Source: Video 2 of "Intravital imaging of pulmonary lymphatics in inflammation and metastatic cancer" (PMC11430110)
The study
The authors built a small suction-stabilised window to film collecting lymphatics, which have bicuspid valves, and the cuff spaces around pulmonary veins in the lungs of living, anaesthetised, mechanically ventilated mice. They use it to study lymph flow and leukocyte traffic in inflammation and cancer.

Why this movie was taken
Tidal volume matters for patients with acute respiratory distress syndrome, so the authors compared two ventilator settings in inflamed lungs. The mouse had received bacterial LPS into the lungs (imaging probably about one day later). One field is shown, first labelled lower, then higher tidal volume ventilation, with minute ventilation matched. Red: cell membranes (most likely the Rosa26 mTmG reporter). Blue: blood plasma (most likely injected Evans blue, which labels plasma proteins). Native leukocytes in the lymph serve as flow markers. Two-photon microscopy; scale bar 50 µm. The printed clock runs from about 0:00:35 to 0:01:47, read as h:mm:ss. On-screen text and outlines were added by the authors.

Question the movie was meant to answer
Does changing tidal volume affect lymph flow, judged from cells inside the lymphatic, in an inflamed lung?

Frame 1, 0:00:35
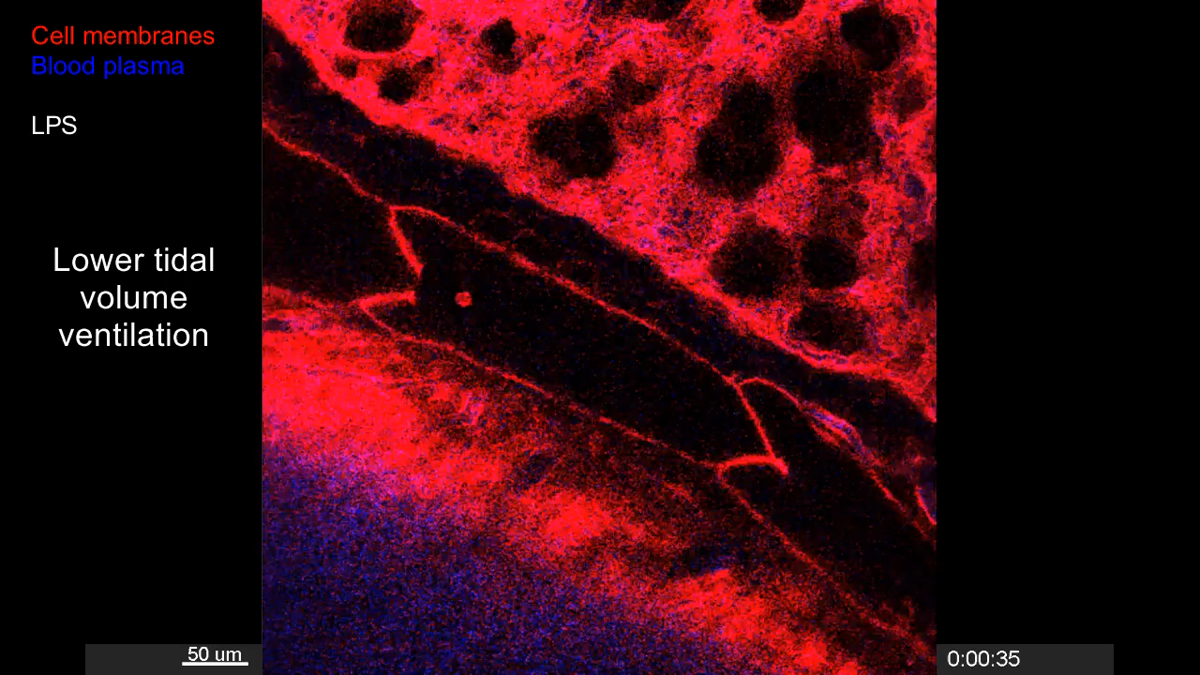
This lung drains its interstitial fluid through a collecting lymphatic lying in the cuff space between a pulmonary vein, recognisable by its plasma-filled lumen and thick wall, and the alveoli, whose membrane-rich walls surround dark airspaces. A thin endothelium bounds the lymphatic, and two bicuspid valves divide it. Their leaflets taper away from the nearer, upstream valve toward the farther one, so the valves should let lymph pass that way and resist its return.

Other work finds that mouse lung collecting lymphatics largely lack the smooth muscle that pumps lymph elsewhere. Breathing probably supplies much of the drive, with the valves rectifying the cyclic pressure and stretch. The experiment tests this by changing tidal volume at matched minute ventilation, so larger breaths presumably come less often.

At lower tidal volume, the upstream leaflets leave a gap of roughly 20 µm, while the downstream tips meet or nearly do in this optical plane. A single round cell, about 10 µm across and probably a leukocyte, sits just beyond the open valve and can serve as a flow marker. Faint plasma label in the cuff fits protein leak after LPS, though there is no uninflamed comparison; the lymph itself looks nearly free of it. One frame cannot show whether lymph is moving.

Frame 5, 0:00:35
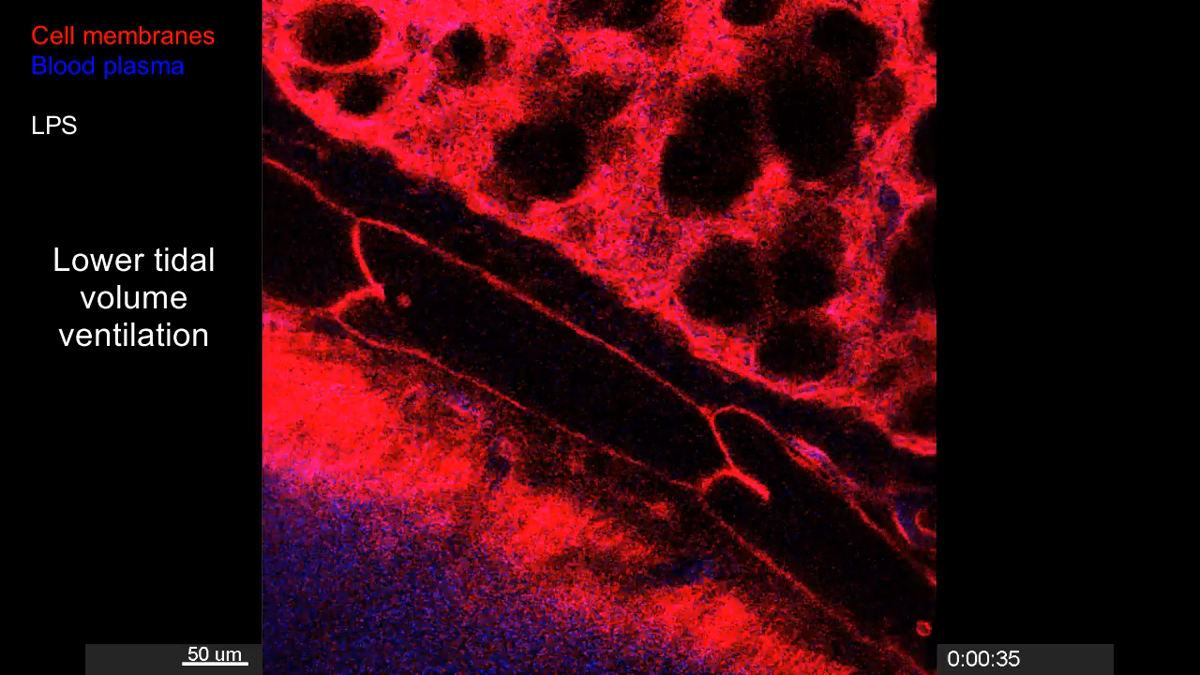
In about 0.15 s, the upstream valve shuts: its leaflet tips, about 20 µm apart before, now meet in this plane. The likely cause is a brief reversal of the pressure gradient, with downstream lymph pressing the leaflets together. The round cell supports this if it is the one seen earlier, having moved almost 20 µm back toward the valve after allowing for tissue movement, yet staying on the downstream side. The downstream leaflets also lie against each other along a longer stretch, so the segment appears closed at both ends.

Lung inflation probably contributes. The tissue shifts, airspaces look somewhat larger, and the valves sit about 4% farther apart, though a change of optical plane could add to all of this, including the apparent closure. Breathing need not be the only drive: in another LPS-treated lung from the same study, a valve kept closing and reopening with the ventilator switched off. The heartbeat, carried through the neighbouring vein, is a plausible second source. A second round cell beyond the downstream valve may simply have been carried into view. Net flow cannot yet be judged.

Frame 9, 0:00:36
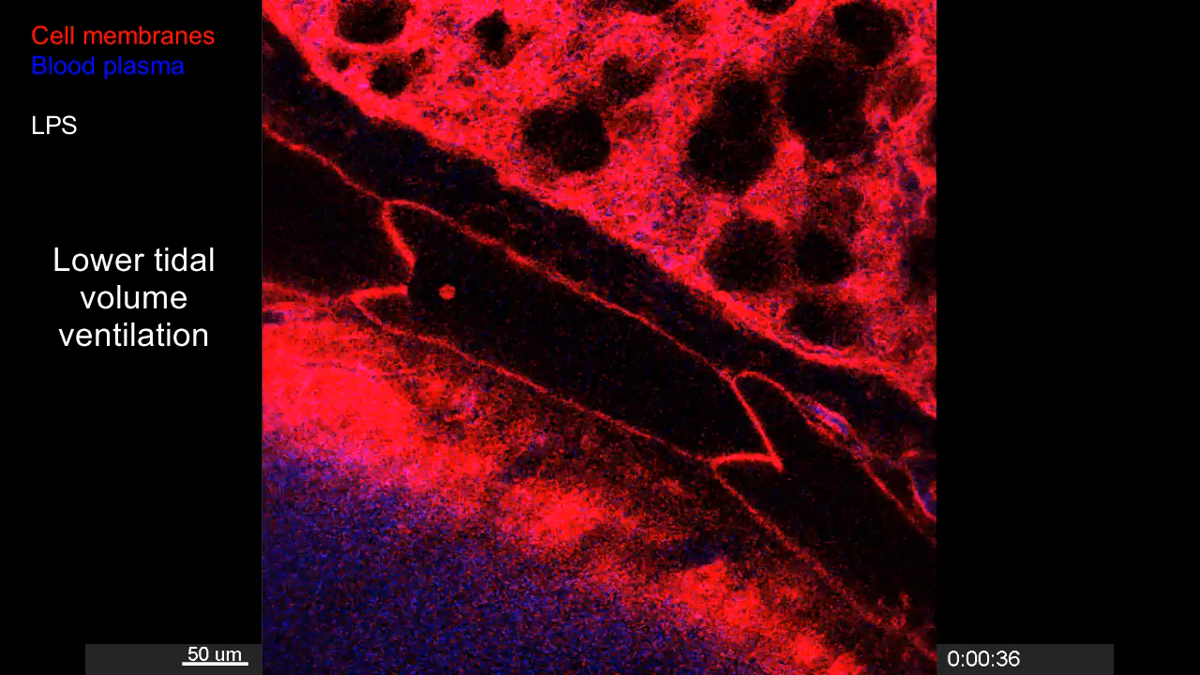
The upstream valve reopens within about 0.15 s, which fits the pressure gradient swinging back to forward. Its leaflet tips, which met in the last frame, are again almost 20 µm apart. The round cell, if it is the same one, has moved roughly 10 µm downstream after allowing for tissue movement, undoing about half of its earlier backward step. Over so short a time this to-and-fro motion hides any slow net transport.

The lung is probably deflating: airspaces look smaller, and the valves sit about 4% closer together, reversing the previous change. Inflation and valve closure therefore coincided in this cycle, though one coincidence cannot separate breathing from another rhythm such as the heartbeat, and a returning optical plane could still contribute. The downstream leaflets lose their long overlap, but their tips still touch, so this plane shows no open exit from the segment. The second round cell would have been carried out of view by the tissue shift, so its absence says nothing about flow.

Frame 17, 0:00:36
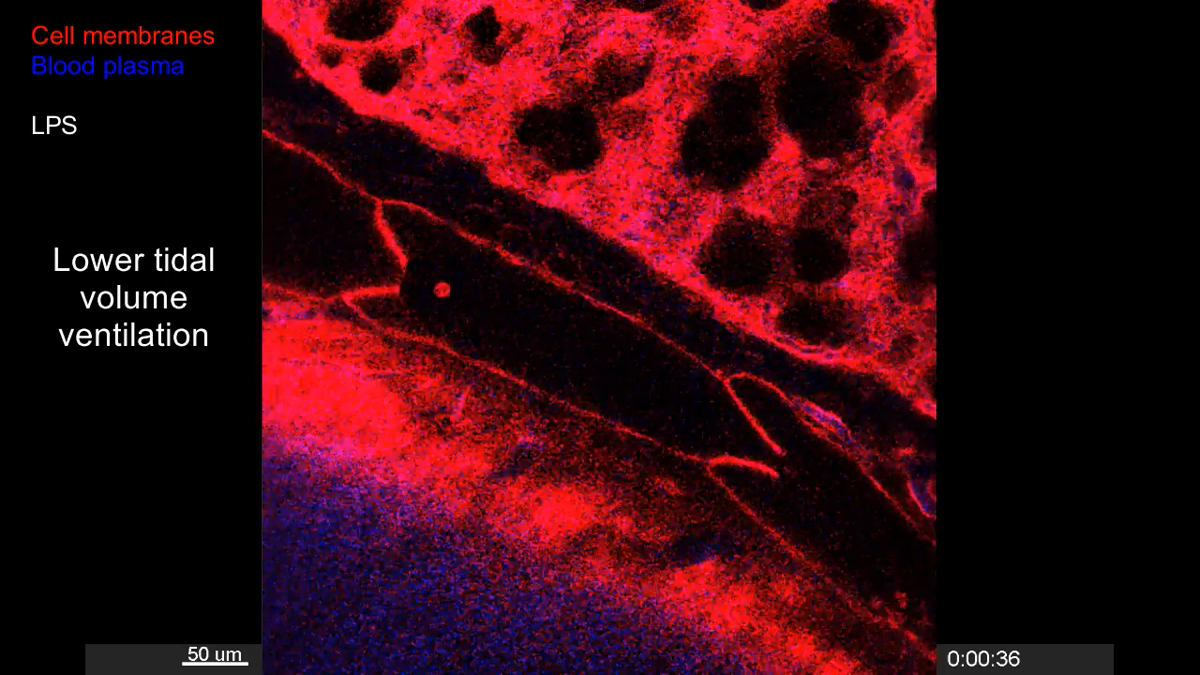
The lymphatic passes through another to-and-fro cycle in about 0.3 s, too fast for a slow vessel contraction. As the tissue shifts, the upstream leaflets close again and the round cell slips roughly 7 µm back toward them. The valve then reopens as the tissue returns, and the cell ends within about 2 µm of its starting place relative to the valve. This time the valves hardly separate, by about 1% against 4% in the previous closure, although the tissue shifts almost as far. Lung stretch is therefore not needed for every closure, and a second rhythm, perhaps the heartbeat, may drive this one. Tissue moving through the optical plane could still contribute.

The downstream valve also behaves differently. Its leaflets press together while the upstream valve is shut, but their tips now stand about 15 µm apart, showing an open exit from the segment. Pressure may briefly favour forward flow through both valves, or the plane may cut the leaflets differently. Any net transport of the cell is too small to see over this single cycle.

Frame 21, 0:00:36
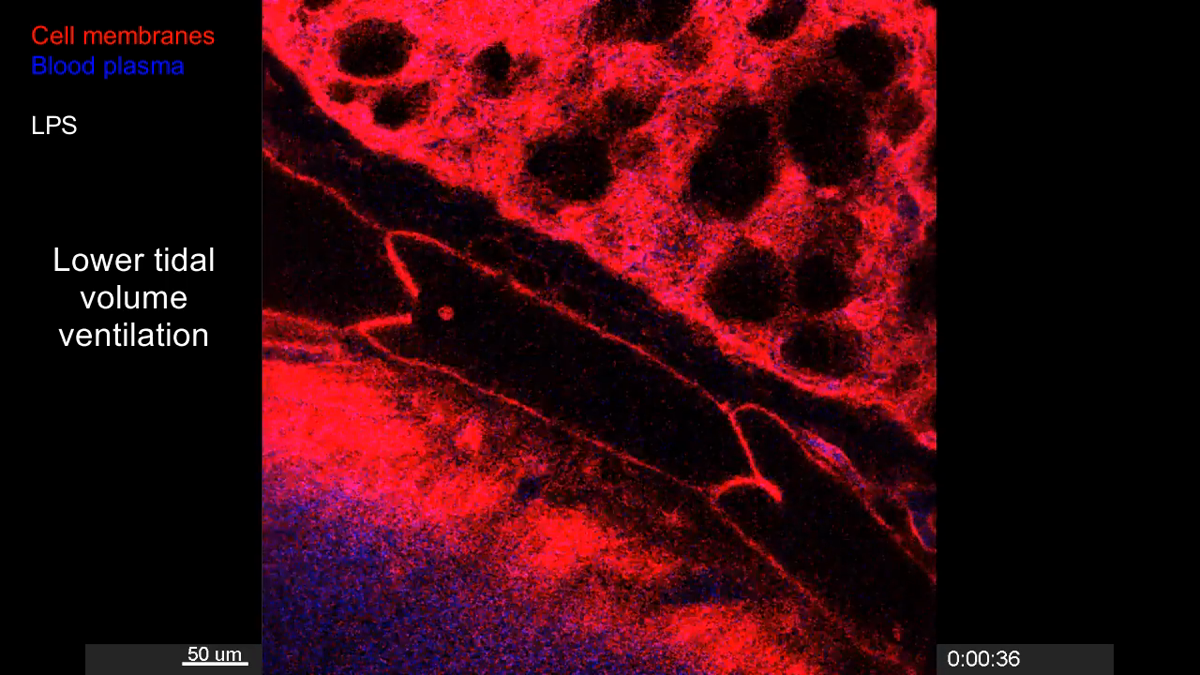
The downstream valve has closed while the upstream valve stays open, so the two valves are not acting in lockstep. In well under a second, the downstream leaflet tips go from about 15 µm apart to touching, while the upstream tips keep a gap of roughly 18 µm, slightly narrower than before. Pressure beyond the downstream valve has probably risen above that inside the segment, so the leaflets resist backflow while the inlet remains available for filling. The walls show no clear widening that would confirm filling.

After allowing for a tissue shift of about 20 µm, the leukocyte lies some 8 µm nearer the upstream valve. That small retreat fits more sloshing, perhaps the start of another reversal. The valves sit only 1–2% closer together and the airspaces look similar in size, so the phase of the breath is unclear. The shift could also have changed the plane through the downstream leaflets. The cell still shows no net advance.

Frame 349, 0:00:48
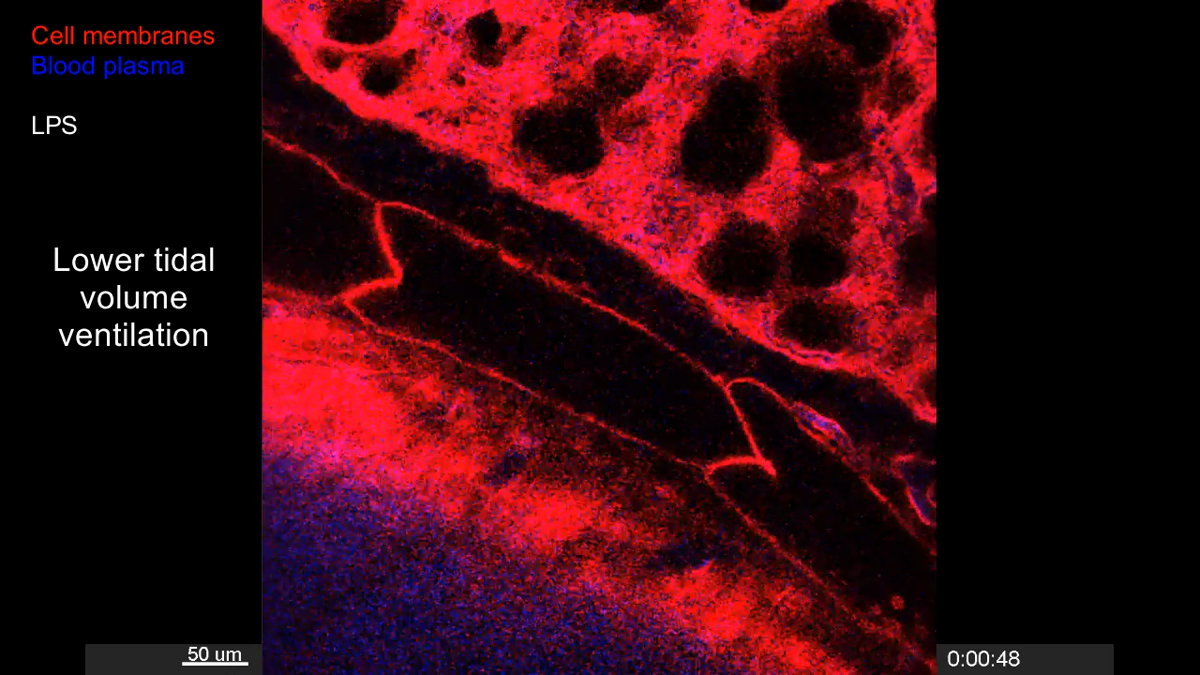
The lymphatic carries lymph slowly forward at lower tidal volume, beneath the to-and-fro motion. Over the first five seconds or so, the leukocyte near the inlet rocked back and forth by about 10–20 µm yet crept some 40 µm downstream, a net speed of about 7–8 µm/s, before fading from the optical plane. It was last seen inside the segment, so its later path is unknown.

The valve cycle is otherwise unchanged 12 s on. The upstream leaflets stand roughly 15–20 µm apart for most of the time and meet only briefly, as the tissue shifts, which is the phase caught now. The downstream leaflets usually touch, with only occasional gaps in this interval. That supports the two valves working independently and suggests that lymph leaves the segment in brief releases, though gaps out of plane could be missed.

A round cell about 130 µm past the downstream valve has held its place near the wall since the start, within a few micrometres. It is probably adherent or outside the moving stream, so its stillness says nothing about lymph flow.

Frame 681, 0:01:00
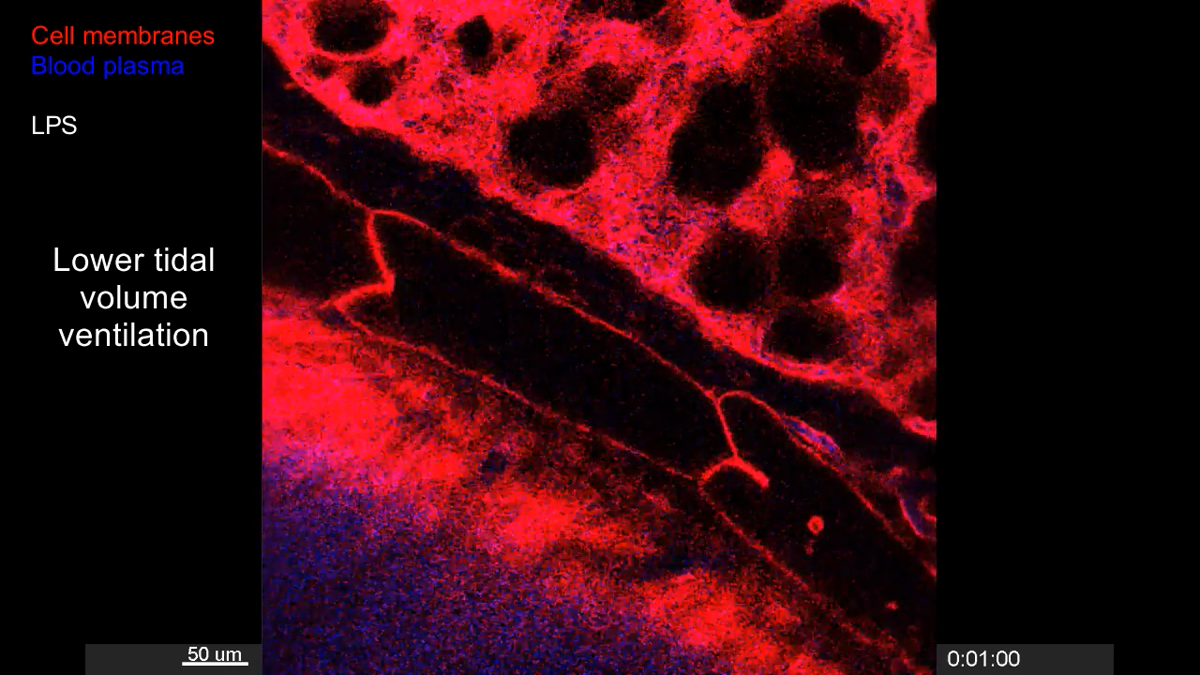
The lymphatic passes leukocytes forward through its valves at lower tidal volume, slowly. At about 0:00:55 a leukocyte that had crept toward the inlet from upstream was caught between the leaflet tips and then appeared inside the segment, so it crossed the upstream valve. A second later another, about 11 µm across, appeared at the tips of the downstream leaflets. It has since drifted to about 45–50 µm beyond them at roughly 9 µm/s, close to the speed of the first marker. Its passage through the exit itself was not caught, and it may have come from another depth in the segment.

This net drift is easy to miss within one valve cycle, because the cell also rocks by up to about 10 µm. The rhythm of the valves has not changed. The upstream leaflets stand roughly 15 µm apart for most of the time and meet in the brief phase caught here, while the downstream leaflets touch except for occasional gaps. The distance between the valves is unchanged, giving no sign that the segment has lengthened. The farther cell, about 130 µm past the valve, keeps its old place as before and is probably adherent, so it does not contradict the forward flow.

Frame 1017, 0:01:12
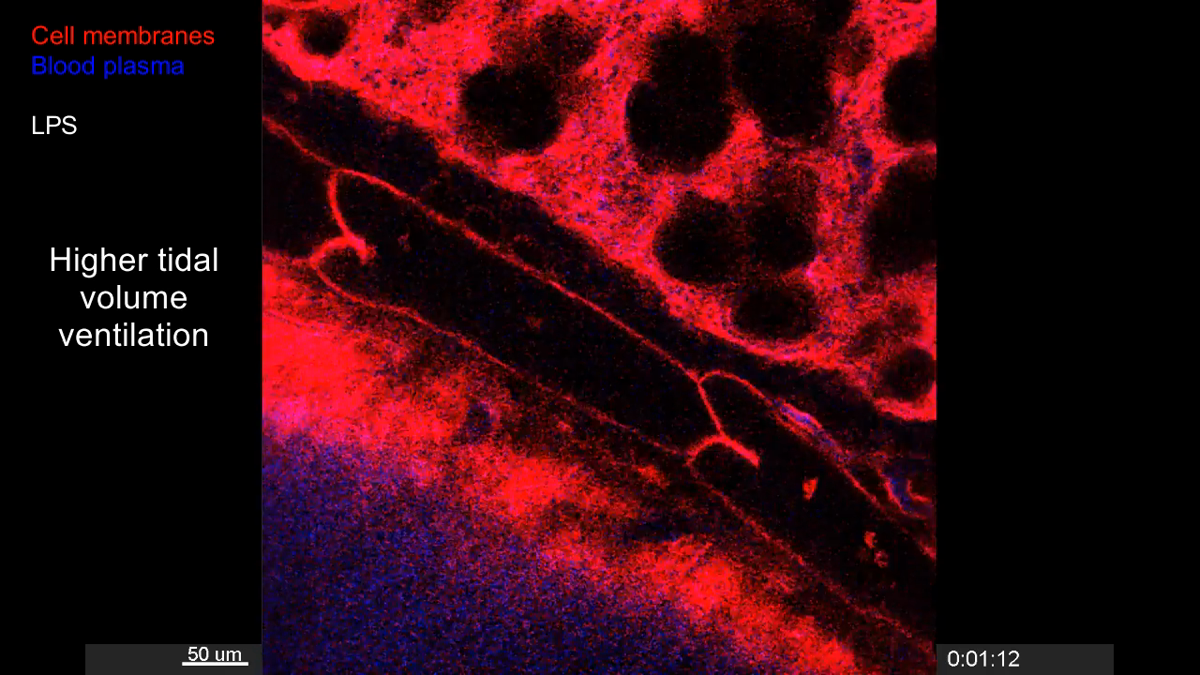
The lymphatic now takes a larger mechanical load with each breath and carries its cells forward faster. The change in ventilation begins near 0:01:08, after which breaths come about 82 times a minute, less than half as often as before. The valve-to-valve distance varies by roughly 10% over these breaths, against about 5% at lower volume, and the neighbouring airspaces enlarge as it lengthens. This frame is near maximal stretch, probably close to peak inflation. Both valves are shut, with the upstream leaflets bowed backward, as downstream pressure would produce. The inlet was open in the less stretched phase just before, so closure here is one phase of the breath.

Several probable leukocytes now occupy the lymph. Two entered view inside the segment, moved toward the exit, and cells then appeared just beyond its leaflets near 0:01:09. The group beyond the exit travelled about 90 µm in less than two seconds, near 50 µm/s, some five times the earlier drift. Smaller backward swings persist within each breath.

The cells in the field changed all at once as the new setting began, too abruptly for the earlier flow to explain. The recording was probably cut there, so the time spent at the higher setting is uncertain.

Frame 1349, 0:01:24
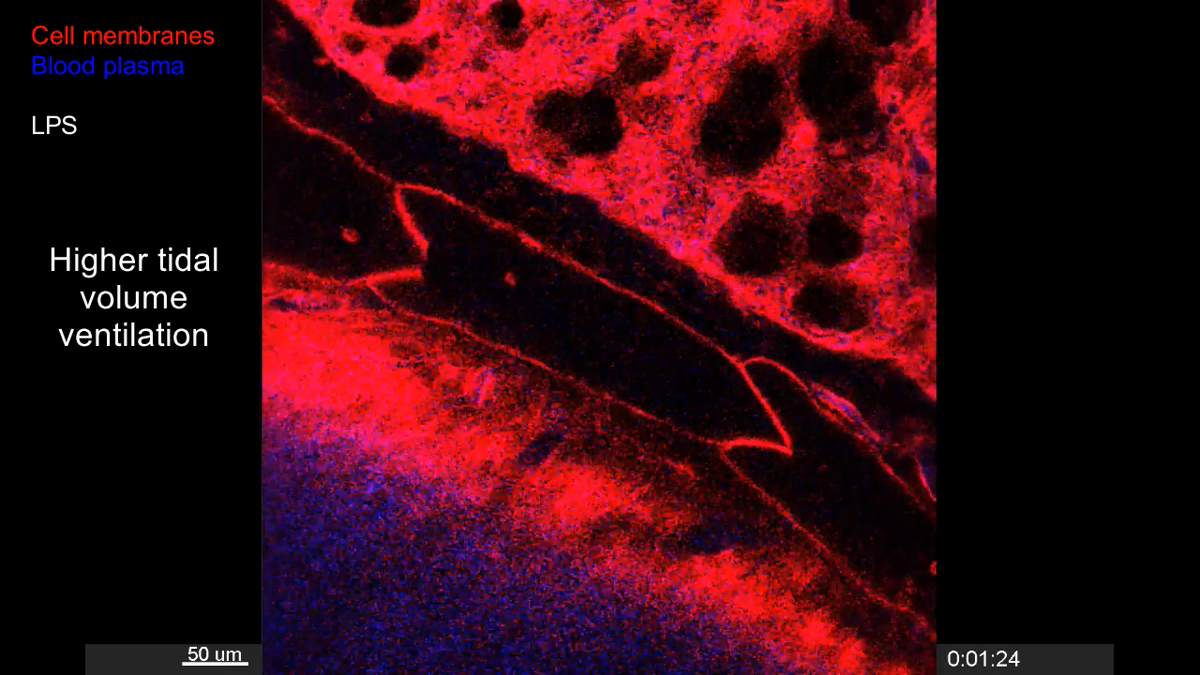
The lymphatic now shows net forward transport across its exit. Over the past 12 s, a pair of probable leukocytes moved some 130 µm along the segment in steps, at about 50 µm/s, and waited just upstream of the downstream leaflets. Near 0:01:19–0:01:20 these leaflets parted and the pair shot roughly 100 µm through them in under 0.3 s, then moved on beyond. Lymph is therefore ejected in short bursts when the exit opens, between longer pauses with the leaflets together.

The inlet follows the breath. Its leaflets meet mainly while the segment is stretched, probably near peak inflation, and part by roughly 15–20 µm as it shortens, as they do now. One probable leukocyte lies upstream and another about 65 µm inside; as the inlet opens, the upstream one moves some 15 µm closer to it and the inner one about 10 µm farther on. Their matching direction suggests forward filling while the downstream leaflets stay together and resist backflow.

The cells that lay past the exit 12 s ago have been replaced, as this transport would produce, although some may also have left the optical plane. Net flow at the higher tidal volume is thus visible in moving cells, not inferred only from their turnover.

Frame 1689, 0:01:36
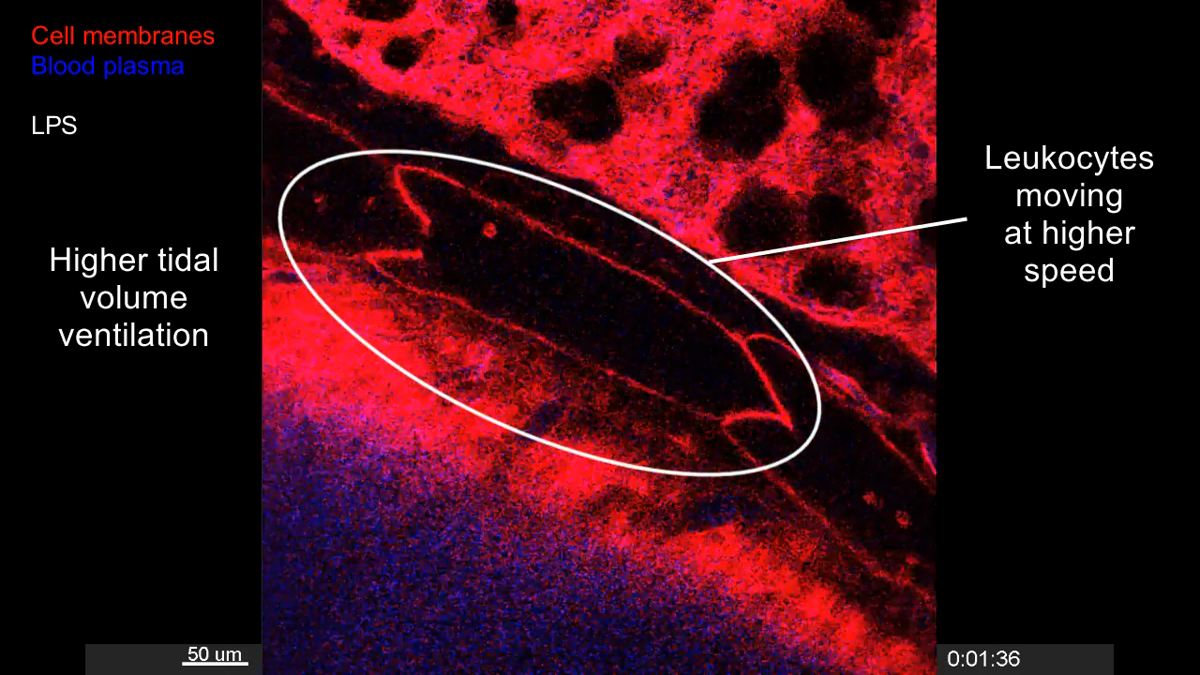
Lymph moves faster in this segment at the higher tidal volume, as the authors' label says, and it carries cells onward as well as to and fro. Between about 0:01:32 and 0:01:34 a pair of probable leukocytes travelled more than 100 µm along the segment at about 55–60 µm/s, against 7–9 µm/s for the cells followed at lower volume. At about 0:01:35 the pair reached the downstream leaflets and emerged beyond them as they parted. The two cells now past the exit are most likely that pair: they moved from roughly 50 to 75 µm past it (nearer cell) during this breath, too far for stretch alone to explain. The downstream leaflets touch again behind them.

Refilling follows. A probable leukocyte lies within about 10–15 µm of the closed upstream leaflets while the lung is more stretched. Once the segment shortens and the inlet reopens to roughly 18 µm, a cell, probably the same one, is about 40 µm downstream, with others waiting upstream. The distance between the valves still varies by about 10%, so the mechanical load has not changed.

